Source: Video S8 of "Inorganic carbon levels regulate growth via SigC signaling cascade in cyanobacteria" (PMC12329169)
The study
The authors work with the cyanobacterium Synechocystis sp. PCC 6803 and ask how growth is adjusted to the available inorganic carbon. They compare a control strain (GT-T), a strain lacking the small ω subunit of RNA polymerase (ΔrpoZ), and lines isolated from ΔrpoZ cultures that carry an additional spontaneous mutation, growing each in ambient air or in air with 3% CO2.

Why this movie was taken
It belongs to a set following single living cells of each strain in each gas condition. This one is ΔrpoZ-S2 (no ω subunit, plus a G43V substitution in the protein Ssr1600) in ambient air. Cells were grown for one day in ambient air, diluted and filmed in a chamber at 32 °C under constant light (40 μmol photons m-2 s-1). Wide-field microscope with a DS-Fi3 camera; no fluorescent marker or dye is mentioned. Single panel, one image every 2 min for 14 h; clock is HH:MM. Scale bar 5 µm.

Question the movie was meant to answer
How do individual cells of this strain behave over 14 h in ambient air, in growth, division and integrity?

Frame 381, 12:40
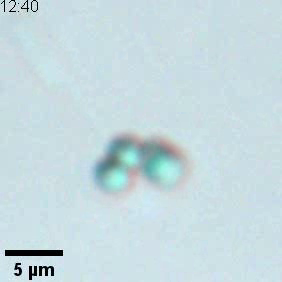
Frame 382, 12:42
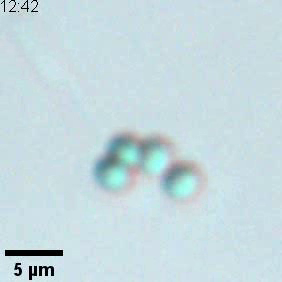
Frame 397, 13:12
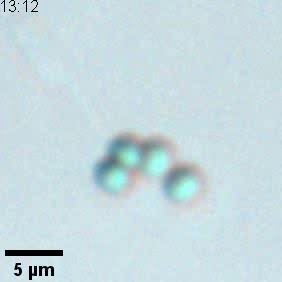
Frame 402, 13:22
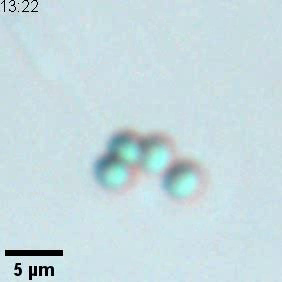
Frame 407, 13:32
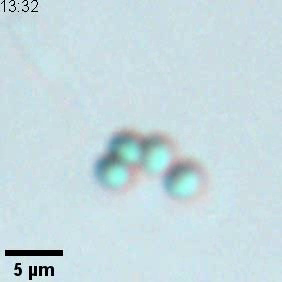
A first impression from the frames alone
Slow tilt, then a snap of 2 min or less: a hidden daughter is released sideways and immediately comes to rest. Seen: the sister's bright centre shifts slightly and broadens by frame 373. It becomes a slanted, darker oval at frame 381. At frame 382 it is two well-bounded bodies about 3.2 µm apart, and they hardly move afterwards. By rough comparison with the neighbouring cell, both daughters moved in opposite senses: the inner one somewhat under 1 µm inward and the outer one over 2 µm outward. The dark crescent and coloured fringe that had built up on the sister vanish at the same moment, as expected if two stacked cells became coplanar. Established: in some bacteria, such as Staphylococcus aureus, daughters separate by fast mechanical fracture of the last peripheral wall and swing on a remaining hinge. Inference: a creep, snap and rest sequence could be a similar stress-driven failure of the last shared envelope in a cyanobacterium. Gravity or confinement toppling an already separate stacked cell would look the same.

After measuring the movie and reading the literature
Stacked sister cyanobacteria tilt slowly, then topple flat
In 2 of 6 movies a round cyanobacterium that had apparently divided along the viewing direction fell open, within one 2-minute frame, into two cells side by side; in one of the two, both rounded cells could be seen overlapping before the fall, so toppling of stacked sisters fits better than sudden wall fracture, but the cause was not tested.

What cannot be tested comes first. Frames are 2 min apart, there is one focal plane and no envelope marker, so neither wall fracture nor its speed can be measured. What can be tested is whether the jump is real, whether it repeats, and whether the sisters were already separate.

Synechocystis is a round cell that splits in successive planes, so a daughter may divide along the line of sight and hide one new cell behind the other. In Video S8 the right-hand sister never shows a waist, while its neighbour pinches in the plane and its halves part slowly, 1.49 to 2.06 µm between frames 300 and 350.

The jump is real. Between frames 381 and 382 the right cell changes more than at any other moment: residual 16.3 against a median of 2.5, with neighbours and background at baseline (6.8 times the median). Two bodies appear 3.17 µm apart and stay 3.2-3.3 µm apart. Summed red absorbance does not rise (1.65 to 1.53) although area grows from 9.5 to 11.9 µm2, so no new cell arrived.

The first reading needs three corrections. Creep starts around frames 364-372. The dark crescent had already faded by 381 (99 at frame 360, 130.5 at 381, 130.2 at 382); only the fringe drops, in part, at the event. Opposite recoil cannot be shown, because the earlier centre blends both cells.

The event repeats in 1 of 5 other movies, Video S6 (ΔrpoZ, ambient air). There two round outlines slide across each other at frames 301-304 and lie side by side at 305, while peak red absorbance falls from 0.33 to 0.21. The nearby pair barely moves. In that event the sisters were apparently two rounded cells before the fast step; in S8 this is inferred only. Counter-examples exist: a stacked-looking cell in S1 had not fallen by the end, and one in S7 eased into the plane.

Cells sat in 100 µl of liquid in a 96-well plate. By my Stokes estimate a fall of a few µm takes about 10-15 s, so gravity suffices within one frame; adhesion would explain the slow start and the rest. Neither was tested. Fast wall fracture, known on a millisecond scale from Staphylococcus and Actinobacteria and absent in two Gram-negative cocci, is not needed. A yielding tether remains possible.

Fig. S10 prints before and after stills, but I found no description of the event. I regard it as an ordinary consequence of out-of-plane division on a well floor, useful mainly as a caution: division times read from flat movies can be late.

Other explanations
1. Fast mechanical fracture of a last shared wall, as in Staphylococcus (about 8%). For: abrupt and then at rest, 2 of 2 events; S8 alone cannot exclude it. Against: in S6 both cells look rounded and overlapping 2-8 min before the jump; creep precedes the jump in 2 of 2; the in-plane sisters in S8 part gradually; the two Gram-negative cocci in the published survey did not snap. The needed test, millisecond imaging, cannot be run: frames are 2 min apart.
2. A residual tether (outer membrane, S-layer, polysaccharide) holds rounded sisters upright and yields under weight or growth (about 15%). Fits everything seen; inseparable from simple adhesion here.
3. Squeezing or buckling under a pad (about 2%): liquid in a 96-well plate, no pad mentioned.
4. Stage jump, refocus or splice (about 1%): left pair and background unchanged at 382.
5. A floating cell landing beside the sister (about 2%): right-hand integrated red OD does not rise at the event (1.65 to 1.53) though the area does.
Remaining about 2%: something else.

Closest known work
PMC4999543 (passages opened) is the nearest paper opened: millisecond mechanically driven daughter separation in Staphylococcus, Macrococcus and Actinobacteria, leaving hinges. Same: abrupt separation of coccoid sisters. Different: measured at 10 ms and attributed to fracture of the peripheral wall; two Gram-negative cocci (Neisseria sicca, Moraxella catarrhalis) constricted gradually. The passages read contained no cyanobacterium. What is left as new: only two examples of stacked cyanobacterial sisters falling flat within 2 min after a slow slide; no new mechanism.
PMC5310064 (search listing only, not opened): microfluidic tracking of single coccoid Synechocystis cells; closest in organism and method; whether it mentions stacked sisters was not checked.
PMC7427965 (listing only): successive perpendicular division planes in S. aureus; a different organism.
Other searches gave no description of toppling stacked cyanobacterial sisters; they match titles and abstracts only.

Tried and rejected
Peak finding on G-R in a check was swamped by background maxima and was redone with a threshold and centroid tracking. Perpendicular widths in a check were unstable (1.5-3.3 µm) because of oblique shading and were not used. Ellipse-based separations in S6 were about 1 µm even before the slide, because the mask includes part of a neighbour, so only area changes are used. The residual detector on S1 mainly caught the scale-bar overlay, so its zero is not evidence. Frames 2-7 of S5, S6 and S2 gave large residuals from starting drift and were ignored. That fringe and crescent vanish at the snap was tested and largely rejected. An earlier wording that optical density halves at the S6 event was too strong: the step itself is 0.33 to 0.21. PMC5310064 was not opened, for lack of calls.

